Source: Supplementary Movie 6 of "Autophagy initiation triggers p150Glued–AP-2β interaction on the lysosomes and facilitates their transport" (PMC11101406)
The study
The authors ask whether the kinase complex mTORC1 influences the association of the endocytic adaptor AP-2 (subunit AP-2β) with dynactin (subunit p150Glued), which links cargo to the microtubule motor dynein. They work in cultured rat neurons and in non-neuronal cell lines, using the mTORC1 inhibitor rapamycin.

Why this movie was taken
It belongs to a set (Movies 5-8) on a candidate cargo, the neurotrophin receptor TrkB. Young rat hippocampal neurons in culture were transfected at about day 5 with TrkB-GFP (presumably green) and mCherry-AP-2β (presumably red) and imaged about two days later by spinning-disc confocal at 37 °C, after 2 h in 0.1% DMSO (control) or 100 nM rapamycin. The single narrow strip appears to be one stretch of axon; overlap of the two colours appears yellow. The file has no descriptive caption: from file order this may be the DMSO control, but the treatment is unsure. Methods give 1 s between frames for 3 min, but the file has 251 frames, so timing is uncertain. Scale and direction of the cell body are not given.

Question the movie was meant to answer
Where are TrkB and AP-2β in the axon, do they occur together, and do the labelled objects move?

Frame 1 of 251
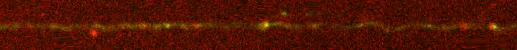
The axon carries TrkB, the BDNF receptor, both on its surface and in membrane carriers that motors haul along microtubules. Kinesins generally take new receptor outward, while dynein, linked to cargo through dynactin's p150Glued, brings internalised receptor back to the soma as signalling endosomes or autophagosome-like organelles. AP-2 is best known for gathering receptors into clathrin-coated pits at the plasma membrane, where it stays only briefly. If AP-2 also binds dynactin, some of it should ride along on moving TrkB carriers, and the experiment asks whether mTORC1 activity influences that link.

At the start, this axon holds both proteins along its whole length, with a faint, uneven TrkB-GFP and mCherry-AP-2β signal along the shaft and a few brighter concentrations. TrkB and AP-2β coincide in a strong punctum near the middle and in another near one end, where AP-2β and TrkB peaks look slightly offset. Other puncta are dominated by one protein, including an AP-2β-rich spot at the axon's edge and weak TrkB spots just off the shaft, perhaps in another process. The shared puncta could be coated pits, endosomes or simply neighbours below the resolution limit; only joint movement would favour a common carrier, and one frame cannot show it.

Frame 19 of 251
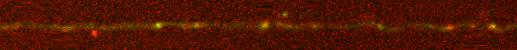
An AP-2β-rich punctum near one end of the axon is being carried along the shaft, at a slow, nearly even pace toward the central shared punctum and without visible reversal. Such directed travel favours a motor-driven carrier or AP-2 assembly over an ordinary coated pit, which should stay near its site on the membrane. It shows little TrkB for most of the run, with only a trace at the end.

A faint TrkB carrier goes about eight times faster. It leaves the central punctum by about frame 3, without detectable AP-2β, and pauses from about frame 12 at a stationary AP-2β-rich spot. Farther along, a brighter TrkB-rich punctum moves the same way for the first few frames, then stops, perhaps through motor detachment or tethering.

The companion full-field movie (Movie 5) shows this same axon ending in a growth cone just beyond the end punctum, so all three runs head away from the tip, toward the soma. Axonal microtubules generally point their plus ends outward [PMC9550224], which makes dynein the likely motor.

The central and end shared puncta and the edge AP-2β spot stay put, consistent with coated membrane sites or docked organelles.

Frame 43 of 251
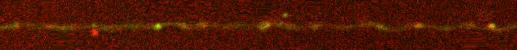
The AP-2β-rich carrier now travels somaward in stop-and-go fashion rather than at the even pace it had before. It hardly moves at first, steps toward the central punctum, pauses again, then makes a longer run by the end, always in the same direction. Pauses of this kind could reflect motors detaching and rebinding, or transient tethering.

A faint TrkB-rich spot ahead of it drifts the opposite way and lies behind it after the first step, so the two probably meet and pass. From about this meeting a little TrkB signal goes with the carrier, and during the last run it exceeds what the shaft normally shows at those places. The carrier may therefore hold a small receptor load, possibly gained at the encounter, although that origin is a guess and AP-2β still dominates.

In the other half, the fast TrkB carrier ends its pause, runs on toward the soma and reaches the halted TrkB-rich punctum by about frame 35, where the two can no longer be told apart. It may have stopped there or docked. The central and end shared puncta remain anchored.

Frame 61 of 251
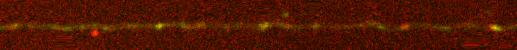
The AP-2β-rich carrier makes one quick step toward the central punctum, then stalls for most of the interval, shifting only within jitter before creeping somaward again at the end. This fits a motor that repeatedly loses its grip or meets an obstacle. AP-2β clearly dominates, but a weak TrkB signal sits with the stalled carrier and exceeds the shaft's usual level there, so it probably holds some receptor.

In the other half, the fast TrkB carrier leaves the halted TrkB-rich punctum, runs toward the soma, pauses at about frames 48-53, and then runs on past the edge AP-2β spot. It shows no detectable AP-2β of its own. Its arrival and departure suggest a carrier that paused at the punctum, though budding of a new carrier from it would look the same.

The end shared punctum, steady until now, elongates and shifts slightly toward the growth cone late in the interval while its AP-2β weakens, so it may be loosely tethered or several neighbouring objects. The central punctum and edge AP-2β spot stay fixed.

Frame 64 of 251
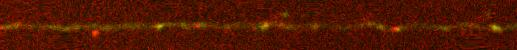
The AP-2β-rich carrier leaves its stall and resumes its run toward the central punctum, and so toward the soma, as expected if its motors re-engage the microtubule track. It is still at first, then takes two similar steps in the same direction as before. AP-2β becomes compact and bright as it moves, so the adaptor stays concentrated on the travelling object rather than dispersing as it would from an uncoating pit; part of the brightening may be focus.

A small TrkB signal sits at the carrier's trailing side in both moving frames, above the shaft's usual level there. This supports a modest receptor cargo moving with AP-2β. The lag itself is less telling, because sequential capture of the two channels, a small channel misalignment, or receptor and adaptor on different parts of one organelle would all produce it.

The end punctum does not continue its outward shift, and the central, TrkB-rich and edge AP-2β puncta remain anchored, so the carrier's run is not drift of the whole axon.

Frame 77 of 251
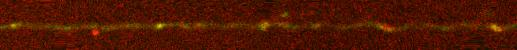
The AP-2β-rich carrier loses its steady progress and, for the first time, probably backs up. It slows over several steps toward the central punctum, then slips back toward the growth cone and spreads along the shaft while the anchored puncta hold still. This fits opposing motors or slippage after partial detachment, so I can no longer say it never reverses. TrkB looks strongest in it just as it reaches a TrkB-rich stretch of shaft, where overlap adds to any receptor it carries. A weak TrkB excess remains as it slips back, so modest receptor cargo is still likely.

In the opposite half, the fast TrkB carrier, already past the edge AP-2β spot, slows and pauses at about frames 68-72, then runs quickly on toward the soma, nearly reaching the limit of the imaged axon. It has kept one direction, broken only by pauses, since it left the central punctum, and no distinct AP-2β travels with it. Receptor carriers evidently do not need detectable AP-2β to move this way.

The halted TrkB-rich, central and edge AP-2β puncta remain anchored.

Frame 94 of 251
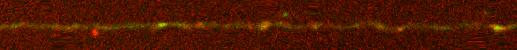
The AP-2β-rich carrier has now clearly reversed toward the growth cone, so the earlier slip was the start of a change in direction. It lingers beside the TrkB-rich stretch of shaft for most of the interval, its AP-2β signal dim and spread out, then becomes compact and takes two quick steps back toward the end it came from. The TrkB-rich patch of shaft stays behind, and only a weak TrkB excess accompanies the carrier. A stall followed by a directed return probably reflects a switch from dynein to kinesin.

Before it turns, a faint AP-2β spot leaves its vicinity at about frame 82 and runs fast toward the soma with no detectable TrkB. It may have budded from the stalled carrier or simply passed it.

The fast TrkB carrier reaches the limit of the imaged axon at about frame 78 and leaves. The end shared punctum becomes more TrkB-rich without travelling, as part of its AP-2β spreads toward the growth cone. The central, edge AP-2β and halted TrkB-rich puncta remain essentially anchored.

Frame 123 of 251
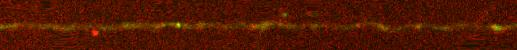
The halted TrkB-rich punctum is on the move again, so it was a paused carrier rather than an anchored site. It barely shifts at first, then advances in small, fairly even steps toward the central punctum, opposite to its first run, and slows again by about frame 120. Weak AP-2β accompanies it early, then is no longer detectable. A second TrkB-rich object, until now on the shaft beside the edge AP-2β spot, leaves at about frame 97 and moves the same way with one pause.

The AP-2β-rich carrier continues back toward the end it came from, with a weak TrkB signal travelling along. All three therefore move toward the growth cone, the direction expected of kinesin, while the central, end and edge puncta stay fixed.

The faint, fast AP-2β carrier reaches the central punctum from the other side at about frame 104. Within a few frames AP-2β draws out from that punctum's soma side and waits just beside it. The two events may be linked, with material arriving and then moving on, but the signals merge at the punctum and chance timing is possible.

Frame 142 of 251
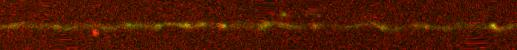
A second AP-2β-rich carrier sets out from its waiting place beside the central punctum and runs toward the soma. It runs steadily, nearly stalls, then steps on again. TrkB follows the same path, pause and restart, well above the shaft's usual level, which is the best evidence so far for the two proteins sharing a carrier. An endosome or autophagosome-like organelle retaining AP-2 would fit: in other cultured neurons mobile axonal AP-2 puncta prefer the retrograde direction and often coincide with LC3 [PMC5385568]. AP-2β leads and TrkB trails slightly, which sequential capture or channel offset could explain.

The TrkB-rich carrier pauses, then creeps toward this newcomer, and so toward the growth cone, without a clear AP-2β signal of its own. Opposite travel in one stretch of axon implies independently driven cargoes, not axon drift.

The original AP-2β-rich carrier makes one short step toward its starting end and stalls. From about frame 134 a faint AP-2β spot approaches it from the central side and comes to rest beside it. The end punctum shifts slightly inward and becomes more mixed, whereas the central and edge AP-2β puncta hold still.

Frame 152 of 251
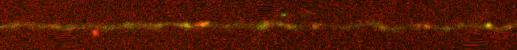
The second AP-2β-rich carrier keeps travelling somaward and closes on the TrkB-containing patch ahead of it. It advances steadily, then slows at the end as it reaches a stationary AP-2β-rich spot present since the start of the movie. The bright, elongated AP-2β streak that forms there is therefore at least partly the carrier lying over this spot, although stretching of the carrier along its track may add to it. The TrkB patch ahead hardly moves and is still separate, so nothing shows fusion. TrkB trails AP-2β through the whole run at the same pace and above the shaft's usual level, which makes shared transport likely.

The end punctum, earlier treated as anchored, creeps inward step by step in the same direction while the edge AP-2β spot stays fixed. It keeps a strong TrkB signal with accompanying AP-2β, making it another candidate shared carrier, perhaps slowly pulled by dynein or released from a tether.

The original AP-2β-rich carrier remains stalled beside the newly arrived AP-2β spot, and the central punctum holds its place.

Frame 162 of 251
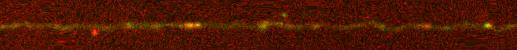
The second AP-2β-rich carrier has nearly halted over the stationary AP-2β-rich spot, just short of the TrkB-containing patch, and a gap still separates carrier and patch for most of the interval. The carrier keeps mixed TrkB signal at its trailing side even while almost stationary. Sequential capture should produce little lag in a still object, so a channel misalignment or receptor-rich and adaptor-rich parts of one organelle become likelier explanations.

Late in the interval the gap closes from both sides: the TrkB patch creeps toward the growth cone and AP-2β reaches toward the soma, until in the last frame two adjoining spots both contain AP-2β and TrkB. The carrier may have stretched, split or begun docking with the TrkB organelle; overlap of unresolved neighbours would look the same, and a single frame cannot show transfer.

The end punctum stops its inward creep, so its motors have probably disengaged or met resistance. The original AP-2β-rich carrier remains stalled while its smaller AP-2β neighbour shifts up against it, perhaps to join it. The central and edge puncta stay put.

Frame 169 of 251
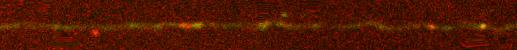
The second AP-2β carrier and the TrkB organelle pass through one another. TrkB makes the longer move, toward the growth cone, while AP-2β shifts a little farther toward the soma, so that they exchange order along the axon. Two small carriers on neighbouring tracks would do this; strands of one organelle pulled in opposite directions are not excluded. Either reading argues against complete fusion.

The TrkB that had trailed the AP-2β carrier runs into the organelle's TrkB and is not seen separately afterward, and AP-2β now leads with no clear TrkB partner. The receptor may have been left behind or handed to the organelle, but two overlapping spots below the resolution limit could look the same.

The original AP-2β-rich carrier ends its stall and creeps toward its starting end, becoming compact with little TrkB, its small neighbour no longer distinct. The end punctum holds, then takes a short inward step carrying both proteins, supporting it as a shared carrier with only intermittent motor engagement. The two approach each other, so axon drift cannot explain both movements; the central and edge puncta remain fixed.

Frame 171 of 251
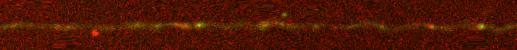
The receptor-rich and adaptor-rich elements at the junction now resolve more cleanly. TrkB gathers into a compact spot that holds its place on the side nearer the central punctum, while AP-2β on the far side becomes dimmer and spreads along the shaft. This supports two separate or only loosely linked objects rather than a completed fusion. The AP-2β dimming could mean that adaptor is dispersing, but two frame steps cannot distinguish this from focus or flicker.

The end punctum edges slightly inward again and turns from strongly mixed to TrkB-dominated, with weaker AP-2β mostly on its inward side. The offset between the two proteins changes from frame to frame, so a fixed channel misalignment alone does not explain it; noise or sequential capture still might. AP-2β may be held only loosely on this organelle, but its loss is unproven.

The original AP-2β-rich carrier blurs and becomes compact again without net progress, and the central and edge puncta stay put.

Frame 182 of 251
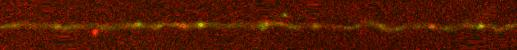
Transport along this stretch of axon has slowed. At the former junction, the TrkB-rich spot stays compact and creeps only slightly toward the central punctum, while the AP-2β-rich element beyond it alternates between a streak and a tighter patch with no net travel. Their persistent separation supports distinct objects, although a thin membrane link cannot be excluded. AP-2β remains concentrated there throughout, so its earlier dimming was more likely focus or flicker than adaptor dispersal.

The end punctum stops creeping and keeps its TrkB, but much of its AP-2β moves off toward the soma and rests a short way inward as a diffuse patch. Adaptor and receptor there were thus separable, either loosely joined or on close neighbours. The original AP-2β-rich carrier shifts within jitter, still with little TrkB. Tethering, or motors that are disengaged or balanced against each other, could explain these pauses.

Between the edge AP-2β spot and the AP-2β-rich element, the slow TrkB object that earlier left the edge spot's side creeps farther toward the growth cone and becomes compact, with little clear AP-2β. The central and edge puncta stay put.

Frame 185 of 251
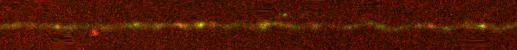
Transport stays nearly stalled, and the receptor-rich and adaptor-rich elements at the former junction keep their separate places. The TrkB-rich spot has AP-2β signal too, but it has come to rest where a stationary AP-2β-rich spot sat from the start, so overlap explains much of this. The two proteins pull apart within it for one frame, with AP-2β on the side facing the adaptor-rich element, then overlap again. A reversal this quick is better explained by noise, sequential capture or jostling than by AP-2 leaving and rejoining.

In the last frame a weak AP-2β spot appears on the TrkB spot's other side, toward the central punctum. It could be a small carrier emerging from there or flicker in the shaft; one frame cannot decide.

The slow TrkB object nearer the edge AP-2β spot spreads, partly regathers and slips slightly back toward the soma, as a carrier with weakly engaged or opposed motors might. The original AP-2β-rich carrier and the end punctum shift only within jitter, consistent with tethering or disengaged motors.

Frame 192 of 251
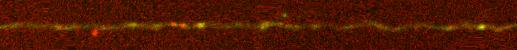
The original AP-2β-rich carrier breaks its stall and runs toward its starting end, approaching the end punctum and the growth cone. It barely moves at first, then steps quickly with compact AP-2β, and finally slows and dims, as expected if its motors re-engaged and then lost grip or met resistance. A faint, fast TrkB object comes up from the central side just before the run, and TrkB then advances with the carrier, or just behind it, to the place where it stops. A TrkB-rich spot of shaft near that place adds overlap, but it cannot account for TrkB that moves. The two objects may have travelled together for these few frames, or a TrkB carrier with active kinesin may simply have overtaken the stalled one as it started.

At the former junction, the adaptor-rich element stretches and, in the last frame, resolves into two AP-2β spots beside the fixed TrkB-rich spot. It may be splitting, or two neighbours may have separated; one frame cannot decide. The weak AP-2β spot on that TrkB spot's other side vanishes at once, so flicker now seems likelier than an emerging carrier. The end, central and edge puncta stay put.

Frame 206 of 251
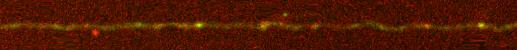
The AP-2β-rich element at the former junction sends out a small AP-2β carrier, which runs fast toward the soma. The two spots seen last time separate: one stays beside the fixed TrkB-rich spot, while the other draws away in fairly even steps, blending midway with the slow TrkB object. It reaches the edge AP-2β spot by the end. This supports splitting, or two neighbours parting, and no distinct TrkB travels with it. The AP-2β left behind dims, through loss or focus.

The original AP-2β-rich carrier reverses again, holding briefly before stepping toward the central punctum and then slowing. TrkB moves back with it through the whole run, above the shaft's usual level, even when AP-2β dominates, so receptor cargo is likely. Repeated reversals fit dynein and kinesin opposing one another on one carrier. Another AP-2β spot stays near its turning point, perhaps shed there or part of the diffuse patch that left the end punctum.

An AP-2β spot beyond the central punctum brightens only at the end, possibly flicker. The end, central and edge puncta stay put.

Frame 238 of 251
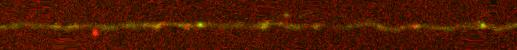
The small AP-2β carrier released from the former junction keeps running toward the soma. It passes the edge AP-2β spot, takes two long steps and reaches the limit of the imaged axon at about frame 220, where it leaves. Its compact AP-2β and sustained direction fit dynein-driven transport, with no distinct TrkB spot travelling alongside, though faint cargo could be hidden in shaft signal.

The AP-2β-rich element left behind brightens and tightens again without travelling, so its earlier dimming was probably focus or flicker, not adaptor loss. The TrkB-rich spot beside it stays put.

The original AP-2β-rich carrier stalls with dim, diffuse signal, then becomes compact and creeps toward the central punctum. TrkB strengthens as it moves and advances with it, usually just behind AP-2β, which favours loosely associated or neighbouring receptor over chance overlap. The separate AP-2β spot left near its turning point moves off toward the growth cone and is probably carried past the end punctum.

The AP-2β spot beyond the central punctum fades at once, supporting flicker. The central, end and edge puncta hold their places.

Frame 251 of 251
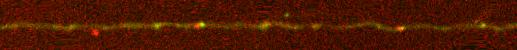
The original AP-2β-rich carrier takes one quick step toward the central punctum, then slows to a creep, as if its motors were engaging only intermittently or meeting resistance. AP-2β dominates during the step, and a compact TrkB signal stays with it through the last frames, often on its trailing side. This TrkB is well above what the shaft shows at the same place earlier, so receptor cargo is now likely; the small lag may be channel offset.

At the former junction, the adaptor-rich element spreads, then tightens and creeps toward the TrkB-rich spot until the two abut. The TrkB spot does not move. This could be renewed contact or docking; nothing shows fusion.

The central and edge puncta stay put, and the end punctum looks dimmer without travelling. Overall, TrkB and AP-2β often meet in this axon, and AP-2β clearly rides on mobile carriers, at least two of which take some TrkB along, while others move with only one of the two proteins detectable. Without a comparison of known treatment, mTORC1's role cannot be judged.

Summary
Axons carry TrkB in organelles hauled by kinesins and dynein, while AP-2 classically gathers cargo at coated pits. Here AP-2β also travelled. Times are frame numbers because the interval is uncertain (about 4 min if 1 s). The companion full-field Movie 5 shows the same axon ending in a growth cone just beyond the end punctum, which gives direction. An AP-2β-rich carrier ran toward the soma (1-70) with pauses, returned toward the growth cone (about 77-192), then reversed again (about 195-251). A fast TrkB carrier without detectable AP-2β ran somaward from the central punctum with pauses and left (3-78). A TrkB-rich carrier halted early, then moved toward the growth cone from about 94 and settled by 171-185. A second AP-2β-rich carrier drew out of the central punctum from about 108, ran somaward with TrkB (123-152), and passed that TrkB organelle (162-170), emerging with no clear TrkB of its own. A small, fast AP-2β carrier left this element somaward (192-220). The end punctum crept inward (142-171), then lost AP-2β toward the soma. The central and edge puncta stayed put, so axon drift cannot explain these movements.

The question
Largely answered. Both proteins occur along the shaft and in puncta, and they coincide at the central and end puncta (frame 1). Labelled objects clearly move, pause and reverse: compare the AP-2β-rich carrier in frames 1, 77, 192 and 251, and the TrkB-rich one in 77, 152 and 185. Joint movement is supported for the second carrier (123-152), where TrkB follows the same path and pause, and for the original carrier on several runs, where TrkB is weak early and stronger from 187; it is likely for the creeping end punctum. Other carriers show only one protein: the fast TrkB carrier (3-78) and the small AP-2β carrier (192-220). The slight lag of TrkB could be sequential capture or channel offset. Direction makes dynein likely for somaward runs and kinesin for outward ones, but no motor was tested. Without a confirmed treatment and comparison, mTORC1's role cannot be judged.

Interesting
Two small AP-2β carriers ran fast toward the soma (about 82-104 and 192-220) with no detectable TrkB, each leaving from beside a stalled AP-2β-rich object. They may carry other receptors, or be transported adaptor assemblies. Mobile AP-2 in other cultured neurons prefers the retrograde direction and often coincides with LC3, and AP-2 co-purifies with p150Glued [PMC5385568]. I am confident of the movement, less of TrkB's absence or of budding. Co-imaging clathrin, Rab7 and LC3, with simultaneous two-camera capture and endogenously tagged AP-2, would test this.

The second carrier arrived at the TrkB organelle with TrkB and left without a clear TrkB signal (150-185). Receptor may have been handed over or left behind, or two unresolved spots simply crossed. The crossing is clear, the transfer a guess. Super-resolution or photoactivated TrkB on one carrier would distinguish these.

The edge AP-2β spot persisted throughout at nearly constant strength without obvious TrkB. In cultured non-neuronal cells coated pits last about a minute and coated plaques several [PMC2731173], so it may be a stable clathrin structure, an aggregate or material in another process. Its persistence is clear, its identity a guess. Photobleaching recovery with clathrin, synaptic and membrane markers could distinguish these.

